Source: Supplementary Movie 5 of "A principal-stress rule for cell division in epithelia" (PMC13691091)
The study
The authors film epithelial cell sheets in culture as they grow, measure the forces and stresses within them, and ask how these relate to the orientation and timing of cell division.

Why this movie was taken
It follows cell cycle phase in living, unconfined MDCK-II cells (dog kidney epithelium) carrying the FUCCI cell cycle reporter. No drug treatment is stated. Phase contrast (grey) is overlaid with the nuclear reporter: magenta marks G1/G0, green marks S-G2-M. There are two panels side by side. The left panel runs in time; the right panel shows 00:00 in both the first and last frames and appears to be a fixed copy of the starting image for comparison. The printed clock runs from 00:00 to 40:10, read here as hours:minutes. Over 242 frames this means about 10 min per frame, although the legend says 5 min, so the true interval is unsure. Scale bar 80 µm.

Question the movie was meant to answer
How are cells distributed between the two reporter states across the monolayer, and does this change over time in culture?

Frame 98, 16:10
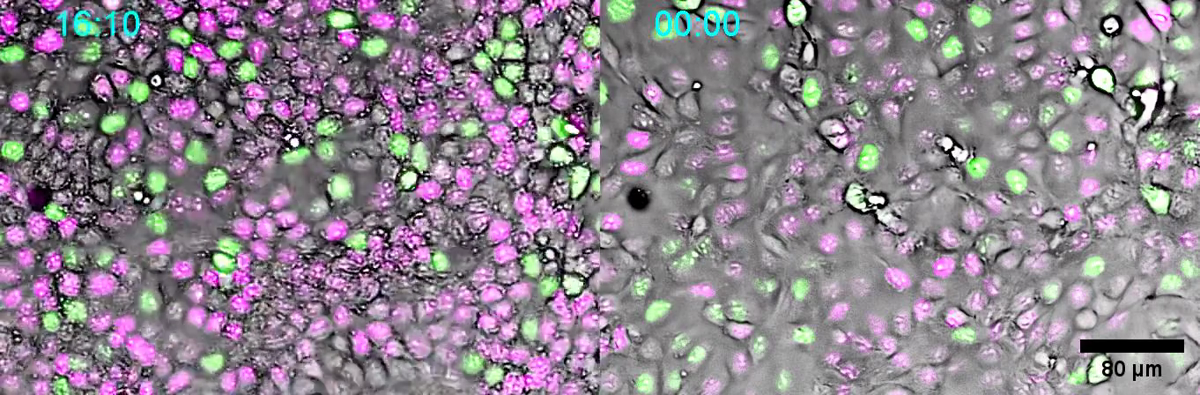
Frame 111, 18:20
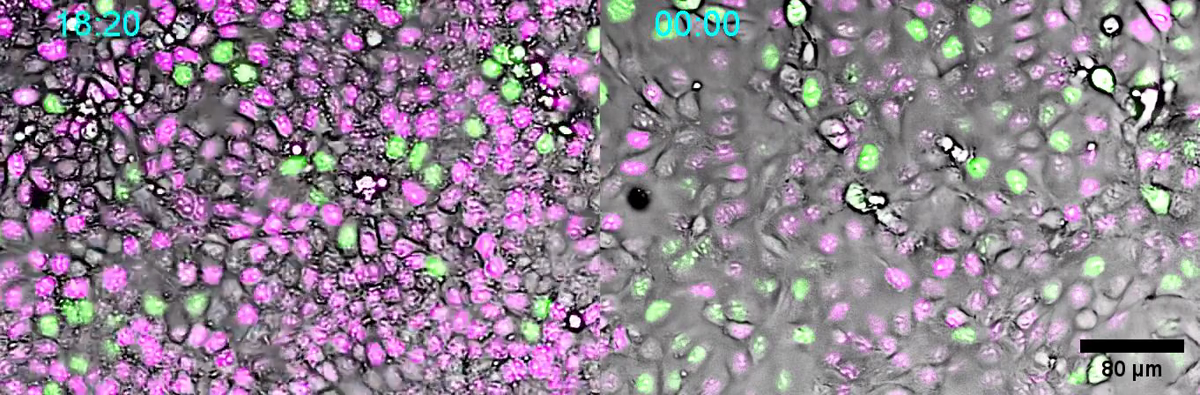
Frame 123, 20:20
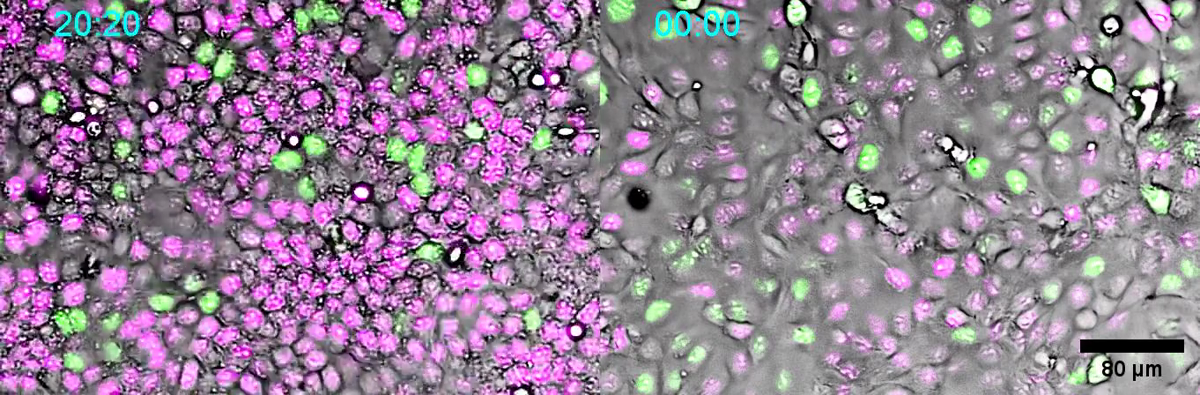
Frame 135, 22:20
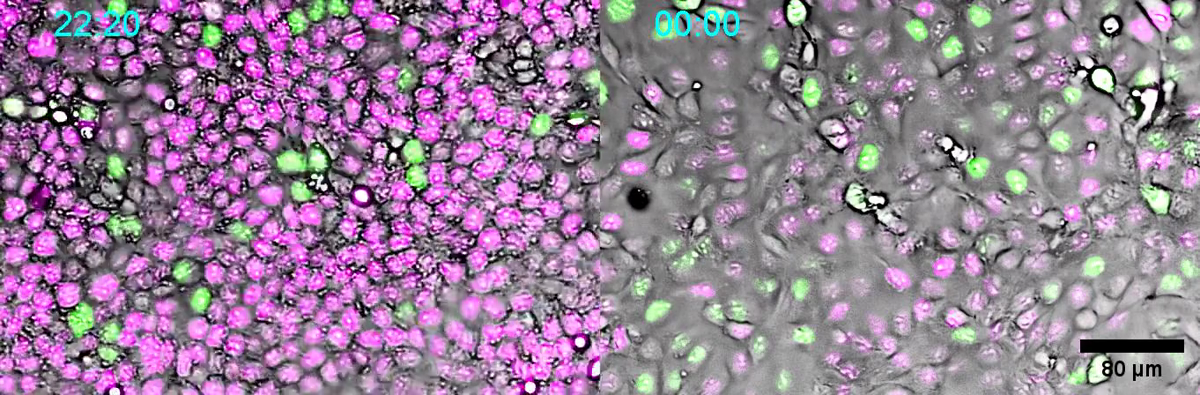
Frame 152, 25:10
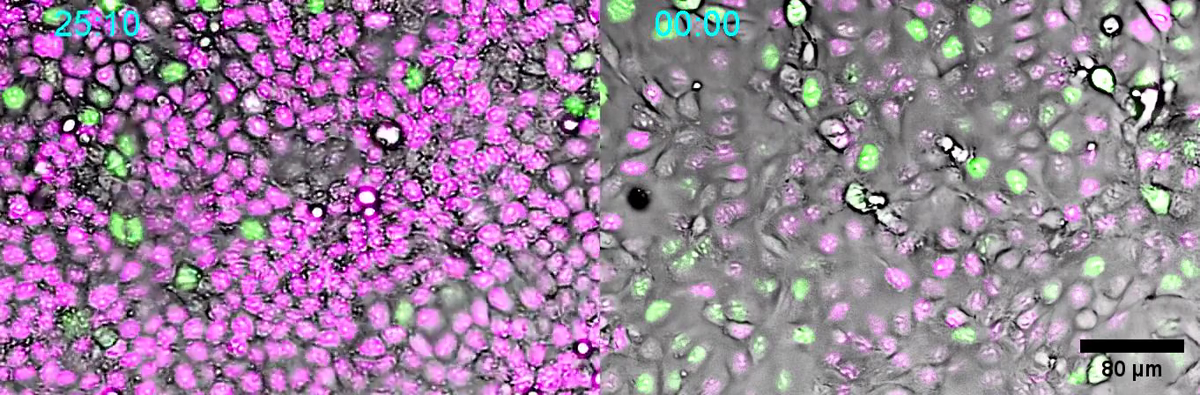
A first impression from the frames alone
Touching cells enter S phase hours apart but leave mitosis almost together. In the stacked pair, the lower cell is mixed at 29:10 and clearly S-G2-M by about 31:00. The upper is still mostly G1/G0 at 31:00, mixed at 32:00 and S-G2-M by about 33:10. Both then lose label within about 20 min (37:00 and 37:20). In the trio, two cells are already S-G2-M at 14:50, while the third gains the label between about 16:10 and 19:30. All three lose it between 22:40 and 24:10. Entry gaps therefore shrink before exit, so shared birth time alone does not explain neighbouring divisions. My inference is that early arrivals wait in G2, or that one mitosis or a shared local stress helps trigger the next. Only two groups support this, and chance remains possible.

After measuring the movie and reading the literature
Neighbouring cells' near-simultaneous divisions look like chance
Two groups of touching kidney cells did turn on the S-phase colour hours apart and then divide close together, but only 4 of 15 checked touching pairs tracked across the film drew closer in time, no more than expected for distant cells with the same difference in start time.

The tests that would show a cause (a marker separating S from G2, a stress map, a perturbation) cannot be run on this movie, and the timing test that can be run came out against the claim.

A cell carrying this reporter turns green when it begins S phase and loses the green when it divides. The first reader noticed two groups of touching cells that turned green hours apart but divided close together, and suggested that early cells wait in G2 until a neighbour's division or a shared stress releases them.

The two groups are as described. In the stacked pair, green appeared at about frames 187 and 198 and division came at 225 and 223. In the trio, green appeared at about frames 60-62, 96 and 107, and division followed at about 133, 140 and 147. Rounding and paired daughters show these are real divisions.

The same cells supply counter-examples. The trio's oldest member had sat in a cluster of four green cells. The other three divided at about frames 80, 86 and 89, one of them having turned green almost together with it, and it waited another 44 frames. A third cell touching the stacked pair was still green at least 17 frames after both had divided.

Tracking green nuclei through the movie gave S-G2-M lengths of 34 frames with a standard deviation of 7. That scatter alone shrinks many gaps: of distant pairs with a 10-12 frame entry gap, 47% converge and 9% divide within two frames of each other. Among 15 touching pairs checked by eye, 4 converged against 5.5 expected from distant pairs matched for entry gap, with a median exit gap of 12 frames against 11.4 (P=0.66). Adding the reader's groups gave 7 of 18 against 7.4. The uncleaned 22 pairs agree, and divisions did not cluster in space (17 close pairs against 17.4 expected).

Some results lean the other way. The trio's first step is uncommon (about 6%), and the late pairs with the reader's groups have a slightly short exit gap (8.5 against 10.8, P=0.30). Coupling in under a third of pairs could be missed.

The best reading is coincidence among cells of variable cycle length. Density-dependent holding in G2 is established in MDCK cells (PMC7617330), and the source paper reports shorter S-G2-M where stress is anisotropic, but neither implies that neighbours' exits converge. Nothing I read in the source text, supplement or peer review makes that comparison; its main figures could not be viewed. No other movie carries the reporter, so repetition is untestable.

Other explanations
(1) Early arrivals wait in G2 and a neighbour's division or shared stress releases them; about 0.06. For: both groups look so; a density-dependent G2 hold exists in MDCK (PMC7617330). Against: 4 of 15 checked pairs converge, 5.5 expected; no exit clustering; the two counter-examples in the same groups. Tests it needs: S/G2 marker, stress map, perturbation; none can be run here. (2) Shared local conditions give neighbours similar S-G2-M lengths. For: duration correlation 0.24 in 15 touching pairs. Against: null -0.54 to 0.45, P=0.15, so not established; it would preserve entry gaps, not shrink them. About 0.06 as the cause of these groups. (3) Tracking or display artefact: rejected for the named cells, read directly from frames with no registration jumps. False exits in the automatic set were removed without changing the outcome. (4) Change in S-G2-M length through the movie: rejected, correlation of entry time with duration 0.008.

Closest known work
Nearest opened: PMC7617330 (passages read): dense MDCK layers prolong G2 (3.0 to 4.6 h) through E-cadherin and Wee1, and held cells are released by stretch or wounding. Same: the G2 hold the reader invokes. Differs: it concerns density and expansion; no neighbour-triggered division in the passages read. PMC13691091 (source, passages read): S-G2-M shorter where stress is anisotropic; division dissipates anisotropy. PMC5104517 (abstract only): strained MDCK cells gather in S/G2 and divide when beta-catenin/Wnt is raised. PMC12571905 (abstract only): states stretch promotes division through Piezo1. What is left as new: nothing positive; a null result for neighbour coupling in one movie.

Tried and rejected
First tracker fragmented touching nuclei; redone with finer smoothing and velocity prediction. Track 292, the trio's oldest cell, was mis-linked to an exit at frame 90; frames show about 133, so its pair was dropped from the checked set. False exits (113, 152, 306, 218, 302) and the uncertain track 147 were dropped. An automatic abrupt-exit filter gave 14 pairs, |dX| 12 against 10.7, P=0.72, 4 of 14 converging. Using each cell once leaves about 12 pairs, about 30% converging. Adding the trio cell's diverging cluster neighbour: 7 of 19, P=0.76. Pair 187/283 (enters 131, exits 204/206), a closely apposed long-lived double nucleus, fell outside the 60-frame duration cap. The null pool was not checked by eye.

